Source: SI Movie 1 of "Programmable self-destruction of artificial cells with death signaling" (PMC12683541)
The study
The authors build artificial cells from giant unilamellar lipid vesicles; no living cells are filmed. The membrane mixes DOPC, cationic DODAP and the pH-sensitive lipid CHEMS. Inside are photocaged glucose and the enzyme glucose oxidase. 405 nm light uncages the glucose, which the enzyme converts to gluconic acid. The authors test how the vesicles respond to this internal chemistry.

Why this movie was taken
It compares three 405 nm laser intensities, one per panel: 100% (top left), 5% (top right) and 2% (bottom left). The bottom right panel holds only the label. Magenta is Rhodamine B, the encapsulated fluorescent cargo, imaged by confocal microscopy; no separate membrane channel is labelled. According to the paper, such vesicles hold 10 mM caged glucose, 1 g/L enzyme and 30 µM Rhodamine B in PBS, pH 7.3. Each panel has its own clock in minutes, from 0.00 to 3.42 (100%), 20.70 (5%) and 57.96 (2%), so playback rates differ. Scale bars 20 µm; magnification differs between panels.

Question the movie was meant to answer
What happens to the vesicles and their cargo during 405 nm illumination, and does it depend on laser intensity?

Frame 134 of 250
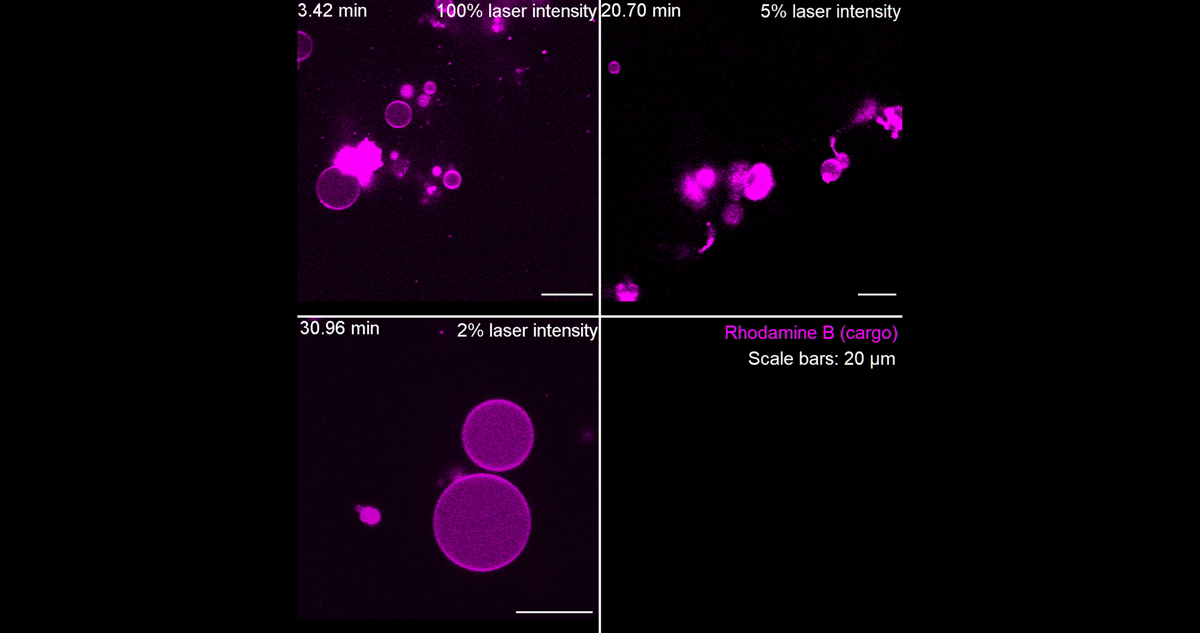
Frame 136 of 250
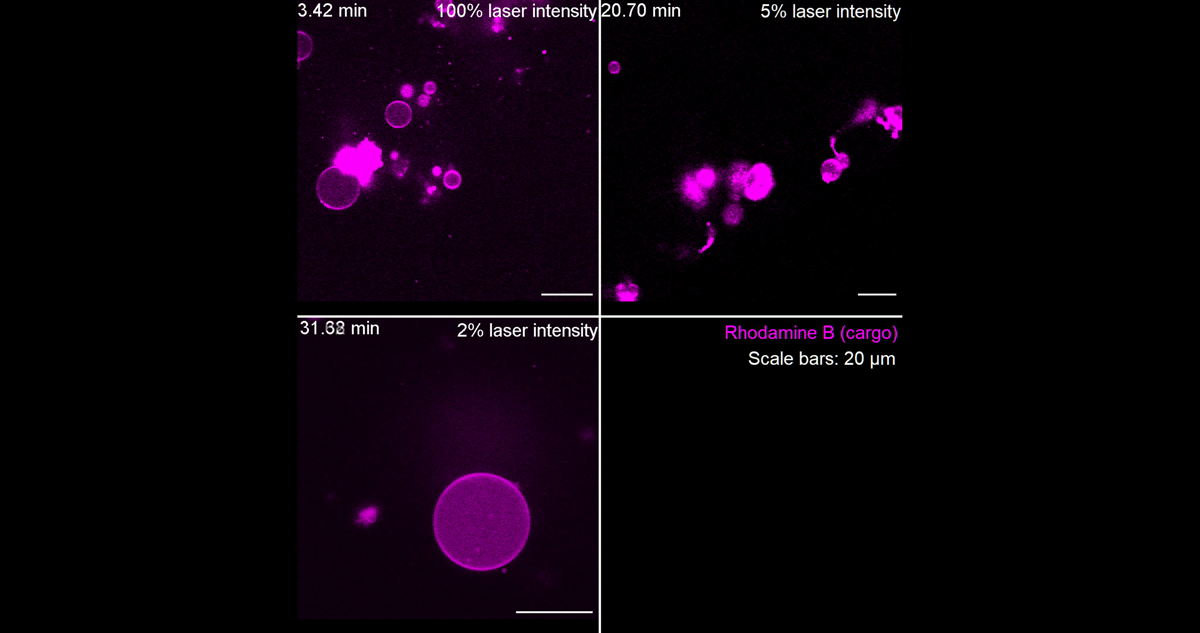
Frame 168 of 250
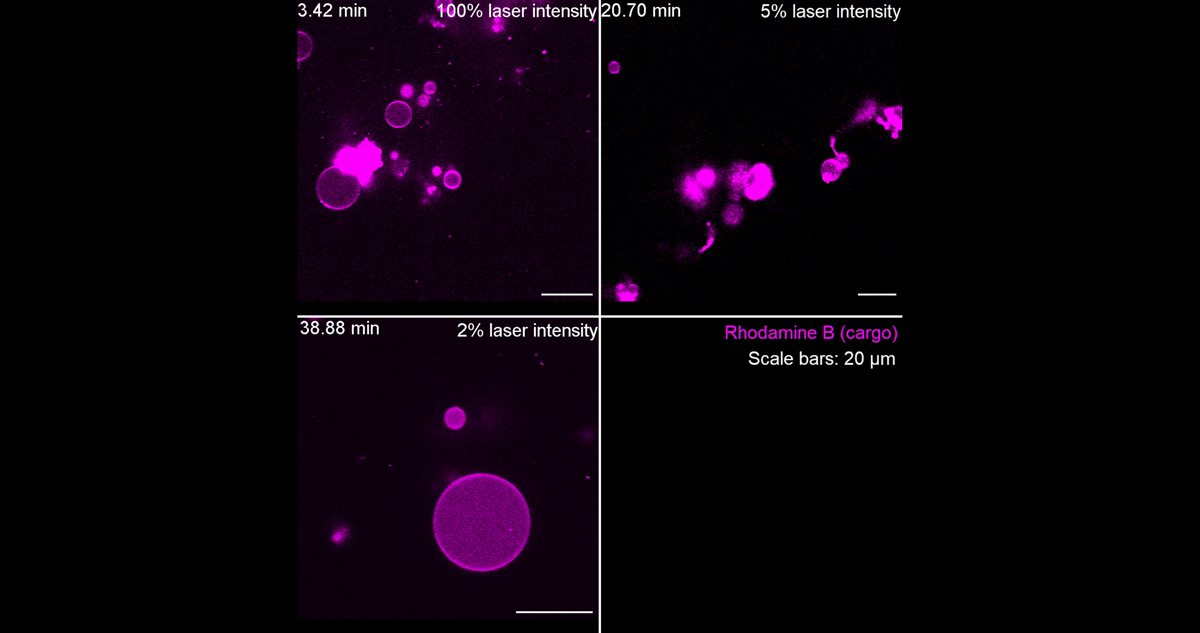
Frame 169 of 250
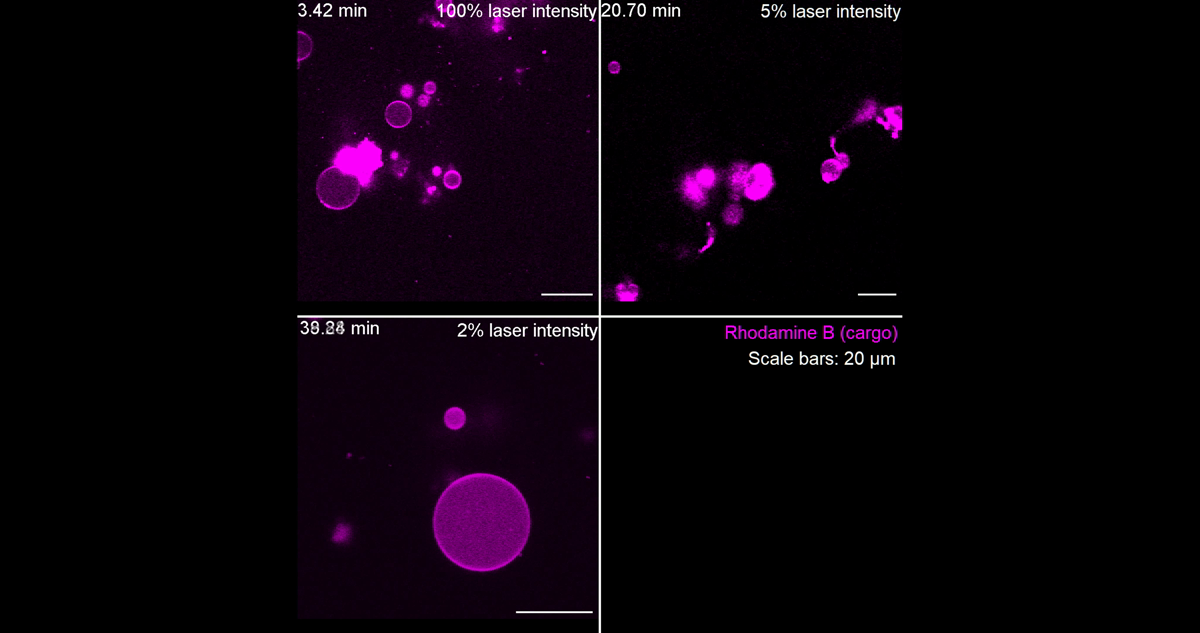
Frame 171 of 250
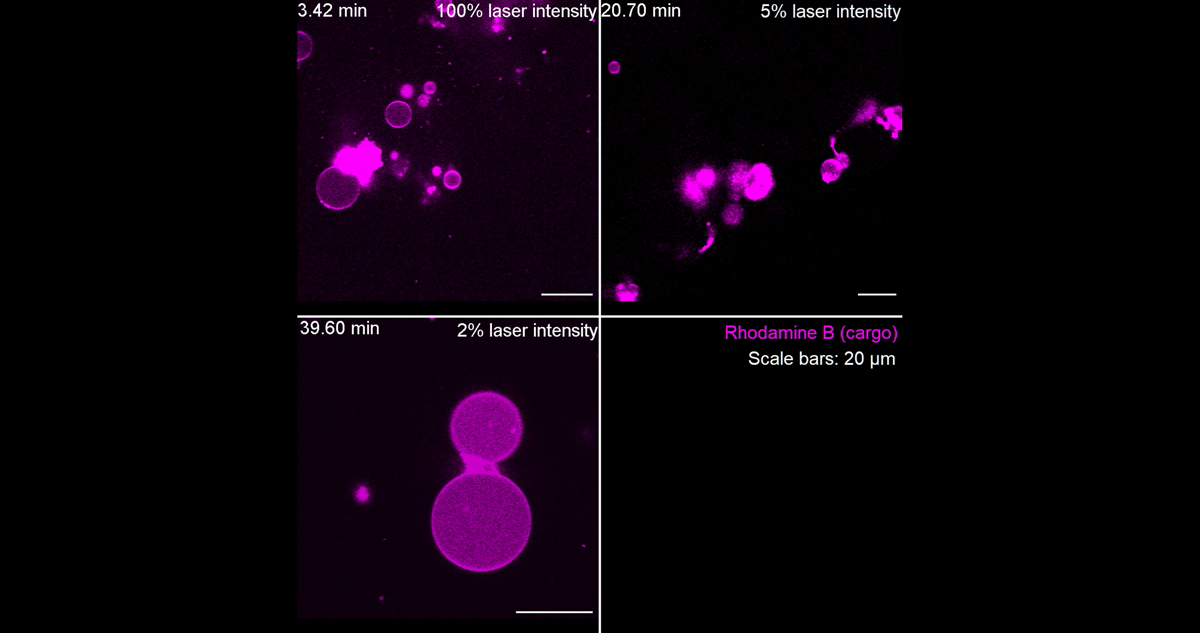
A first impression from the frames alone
The vesicle scored as bursting near 31 min may instead have rolled out of the section and returned at 39.6 min. Seen: the upper vesicle vanishes between 30.96 and 31.32 min, leaving a broad haze. At 39.60 min a partner of about 19 µm appears at nearly the same place beside the same cell. From 36.7 min a small disc and a faint blur already lay inside the future partner's outline, as the cap of an out-of-plane vesicle or nearby lipid might. The partner's section later falls to about 15 µm and reaches about 21 µm after the last rupture, so it moves relative to the plane; 21 µm is close to the original width of the vanished vesicle in frame 1. Inference: a tethered vesicle could roll around its neighbour, and out-of-focus light could contribute to the haze. Against this, the haze widens and fades as after other losses, and at least one other vesicle in this field was of similar size. If it is the same vesicle, the 2% burst count drops and a survivor has lasted the whole movie.

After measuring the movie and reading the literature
Vanished vesicle burst; a different one arrived
The artificial cell that vanished at about 31 minutes left a spreading cloud like three of the four other losses in its panel, and the one seen beside the same neighbour at 39.6 minutes is a larger sphere, so in this single event it is very probably a different vesicle.

The decisive data, a z-stack, do not exist, so this verdict is an inference about one event. In the 2% laser panel an artificial cell touching the large lower vesicle disappears between 30.96 and 31.32 min, and at 39.60 min one of similar apparent width sits on the same neighbour. That is seen. That they are the same vesicle is not supported.

First, the haze. After 31 min its sigma goes from 11.8 to 21.5 µm in one source interval, and it fades within about two and a half minutes. Three of four other losses in the panel leave similar widening hazes, including the 57 min rupture with visible fragments; the small vesicle lost near 17 min left no clear one. Intact vesicles partly leaving the plane raise their surroundings by no more than 0.5 counts (two cases), and the defocused blur at 37-39 min is compact, sigma 3.6 µm. Against this, the integrated haze signal is not conserved in my fits, so the strict diffusion test was not passed.

Second, size. A sphere cut off its equator has a slanted, blurred wall; the left vesicle leaving the plane shows the effect. At matched section width, about 19-20 µm, the vanished vesicle's edge is 0.59-0.71 µm in 23 of 23 movie frames and the later vesicle's 1.00-1.15 µm in 20 of 20, while their neighbour stays sharp. These are repeated views of two objects, not independent samples. The later vesicle then shows a 21.8 µm section. The vanished one was therefore about 19-20 µm across, the later one 1.4-1.5 times its volume. I infer a different vesicle, about 95%.

The newcomer probably arrived near 36.5 min, when blur and small disc appear together. The disc straddles the later outline and is not a polar cap. At 39.4 min the lower vesicle widens and brightens in one step; refocus, movement or a push by the newcomer cannot be separated. Where it came from, and what caused the burst, are untested.

The paper does not discuss this. Agarose was added only to reduce movement, Fig. 3D shows similar vesicles nearby and intact ones at new positions by 60 min, and Fig. 3C shows no rise near 39.6 min but pools three experiments. Figs S1-S3 do not show this series. What is left is an ordinary caution: in a single plane, a newcomer can take a burst vesicle's place.

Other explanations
A. Same vesicle rolled out and returned (~4%). For: same neighbour; 21.8 µm is close to its 22.1 µm at 19-23 min. Against: 23/23 v 20/20 frames differ in edge width at matched section, spreading haze, new neck. Lumen is higher (139 v 114), but the lower vesicle rose too (125 v 108), so the ratio 1.11 v 1.06 is weak.
B. It moved away just as an unseen vesicle above or below burst (~2%, mostly inside A). For: no z-stack. Against: haze centre at frame 136 lies within ~4-5 µm of the vanished vesicle (fit partly masked), and the events coincide; it does not remove the size mismatch.
C. It left without bursting and a different vesicle came (~2-4%). For: the small lower-right vesicle vanished at ~17 min with at most 1.4 counts of nearby rise, so loss without a clear haze occurs; its lesser volume could also explain that. Against: the 31 min haze.
D. Newcomer already nearby from 31 min, out of section. For: centre signal creeps from ~15.3 to 18 counts over frames 146-157. Against: blur, disc and smudge jump together at frame 158. Not excluded; identity unaffected.
E. Splice or gain change at 39.4 min. For: lower lumen jumps 13%, background falls about one count. Against: background does not rise, rim peak barely changes, the lower section also widens. A relative z-shift (~3 µm if spherical) or a push by the newcomer fits better; refocus and motion cannot be separated.

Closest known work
Nearest opened: PMC4853705 (Lira 2016, agarose immobilisation; passages). Same: GUV movement confounds imaging; free GUVs shift micrometres in seconds to minutes. Differs: reports 0.25-0.5% agarose stops lateral motion, at least for 10 min at 0.5%, whereas vesicles here shift over an hour in nominally 0.4%; does not treat burst counts. D ~404-417 µm²/s for small dyes with or without gel.
PMC12683541 (source, opened): same bursts and cargo release; nothing on vesicles entering or leaving the section.
PMC11481189 (Malik 2024, opened, passages): light-induced GUV explosion by lipid oxidation; different trigger, no replacement or return in the passages read.
Left as new: nothing of principle, only the identification of one replacement in this movie. Searches showed no closer abstract.

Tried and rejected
Lumen brightness as identity tag: the lower vesicle's lumen jumps 13% in the same frames. First edge-width measure too coarse (0.13-0.26 µm steps); redone sub-pixel with a tilt control and in every frame of two windows. Integrated haze signal, the first reader's own refutation test: attempted, NOT passed; amplitude x sigma cubed is not conserved (38,900, 76,300, 100,700, then falling), and late fits at 23.5 min hit the bounds. The masked, cropped 2D panel cannot settle it; the verdict rests on widening plus size. My earlier statement that all other well-seen losses left haze is narrowed to 3 of 4. Internal specks: not traceable by eye. Right-hand blob as focus marker: no clear step, which does not support a global refocus.

